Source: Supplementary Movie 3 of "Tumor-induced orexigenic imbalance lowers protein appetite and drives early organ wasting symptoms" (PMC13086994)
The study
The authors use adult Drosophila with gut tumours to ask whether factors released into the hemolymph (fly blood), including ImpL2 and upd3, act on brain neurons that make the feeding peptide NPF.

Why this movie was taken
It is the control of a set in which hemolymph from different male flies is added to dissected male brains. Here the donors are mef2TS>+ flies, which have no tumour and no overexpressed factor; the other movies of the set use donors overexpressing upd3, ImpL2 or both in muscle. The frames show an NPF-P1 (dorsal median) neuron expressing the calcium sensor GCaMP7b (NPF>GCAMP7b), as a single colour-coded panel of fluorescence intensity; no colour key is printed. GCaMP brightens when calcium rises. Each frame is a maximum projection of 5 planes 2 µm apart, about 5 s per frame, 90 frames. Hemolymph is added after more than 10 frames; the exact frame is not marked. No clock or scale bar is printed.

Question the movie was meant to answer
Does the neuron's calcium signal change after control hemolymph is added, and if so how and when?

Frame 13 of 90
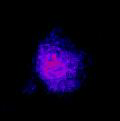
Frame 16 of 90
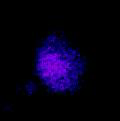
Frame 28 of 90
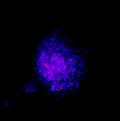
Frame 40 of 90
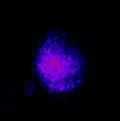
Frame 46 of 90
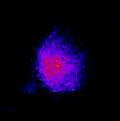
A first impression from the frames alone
Control hemolymph is followed by a two-phase response: a deep dip, then a slow overshoot. Seen: the soma's GCaMP signal falls to about 37% below baseline within about 25 s of the cell's shift at frame 12, recovers, and peaks about 50% above baseline near frames 67-72. A control would be expected to stay near rest. Inference: the cell may be inhibited and then rebound, or an effect of fluid addition may be followed by slow excitation by normal hemolymph sugars, amino acids or peptides. If the dip and overshoot are the ordinary response, donor factors should be judged by how they change the recovery as well as by the final level. One cell, with no vehicle control and an unmarked addition time, cannot assign either phase to hemolymph.

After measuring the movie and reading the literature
Control fly blood dims, then brightens, feeding neuron
When blood from healthy flies is added to a dissected fly brain, the calcium-sensor signal of one feeding-peptide neuron drops by about a third and then slowly rises well above its starting level, a response the source paper already describes and plots in eight control neurons.

A neuron that makes the feeding peptide NPF was imaged while hemolymph from healthy control flies was added to its dissected brain. The missing tests come first: no buffer-only addition and no trace of the co-expressed red protein were found, so the cause of either phase cannot be settled here.

The observation is confirmed in this one cell. After converting colours to intensity, the resting signal is flat to about 2%. At frame 12 the cell jumps by two pixels and the signal begins to fall, reaching -37% by frame 18. It recrosses baseline near frame 45 and peaks near +53% at frames 67-68. Percentages depend on an unknown display black level; a small offset gives -31% and +44%.

The course is not made by drift, saturation or an evident focus change: width and image pattern stay almost constant, while the same measures flag two other movies. One check went against a purely cellular dip. A small labelled spot beside the soma also dims, by 29%, though it later rises only 10% against 50% in the soma; in Movie 6, structures outside the soma dim too. The dimming occurs in all six movies. It may be partly an effect of adding fluid, or calcium falling in several processes at once. The overshoot is mainly in the soma.

The overshoot repeats in the other control movie and in the upd3 movie, which has a focus jump, and is absent with Yki, ImpL2 and ImpL2+upd3 hemolymph: two of five other movies.

The source paper already reports it. Control hemolymph 'caused a post-inhibitory excitation response'. It is plotted for five control neurons and for three with this donor genotype, with addition marked at the time of the jump. All eight traces dip and then exceed zero, by eye, but two rise only to about +0.1. The reader was right that this is the ordinary response; the concern that there is only one cell is answered by the supplement.

Cause remains open. Group means depend on the donor, which favours hemolymph content for the late rise, but at least two of five Yki traces also rise, overlapping weaker controls, and one ImpL2+upd3 trace stays slightly positive. Whether the rise is a rebound is also unsettled. In the upd3 averages a similar late level follows a shallow dip, which argues against an obligatory rebound; but that is three traces, one dominating, and the upd3 movie itself dips. The main finding is not new; only this weak lead about separable phases is left.

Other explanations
1. Rebound after true inhibition (authors' wording): about 25% for the late rise. For: order; in Supp. Fig. 3j the shallowest control dip has the weakest overshoot. Against: the deepest dip need not give the largest overshoot; upd3 averages reach the same late level after a dip of about -0.08; no voltage record.
2. Addition, dilution, scattering or z-shift (100 microlitres into 150): about 50% for the dip, 15% for the late rise. For: dimming in 6 of 6 movies; a shift at the same frame here; the neighbouring spot (-29%) and, in Movie 6, outside structures (-26%) dim with the soma. Against: the step shift does not reverse while the signal recovers; outline unchanged; the published mean dip is deeper in controls than in other donors. The neighbouring spot may be a neurite of the same or another NPF cell, so its dimming could also be calcium.
3. Sugars, amino acids or peptides acting directly or through upstream cells: possible, untested. HL3 holds 115 mM sucrose and 5 mM trehalose and dilutes the hemolymph, which weakens a simple sugar account.
4. Spontaneous activity: under 3%; timing is locked to addition across cells.
5. Display or codec artefact: under 3% for the course; it does alter amplitude.

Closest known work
PMC13086994 (source paper, opened by passage, figures viewed): same neuron, assay, two-phase course and name. Nothing in the main finding is left as new. It attributes the rise to secreted factors; no buffer control was found.
PMC8089096 (opened by passage): ex vivo fly brains, DTK neurons respond to D-glucose, TAKR99D neurons and insulin cells respond slowly, perhaps from stimulus penetration. Differs: other neurons, pure sugar, no initial dip in the passages read.
PMC8139827 (opened by passage): NPF neurons lie downstream of thirst neurons via AstA-R2. Differs: no acute hemolymph trace in the passages read.
PMC5055474 (abstract only, not opened): larval insulin cells sense leucine ex vivo.

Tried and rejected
- Lateral drift as the cause: registration leaves the course unchanged.
- Focus or shape change as the whole cause: near-constant width and correlation here; the test flags Movies 2 and 4. A uniform attenuation would pass this test, so it is not excluded for the dip.
- Soma-only dip: rejected, the neighbouring spot dims too.
- Saturation, clipping, duplicates: none.
- Display scaling as the cause of the course: changes amplitude only.
- Ranking donors by dip depth from movies: rejected; single movies disagree with published averages for upd3 and Yki.
- Literature searches for hemolymph on imaged fly brains: nothing closer than the source paper.

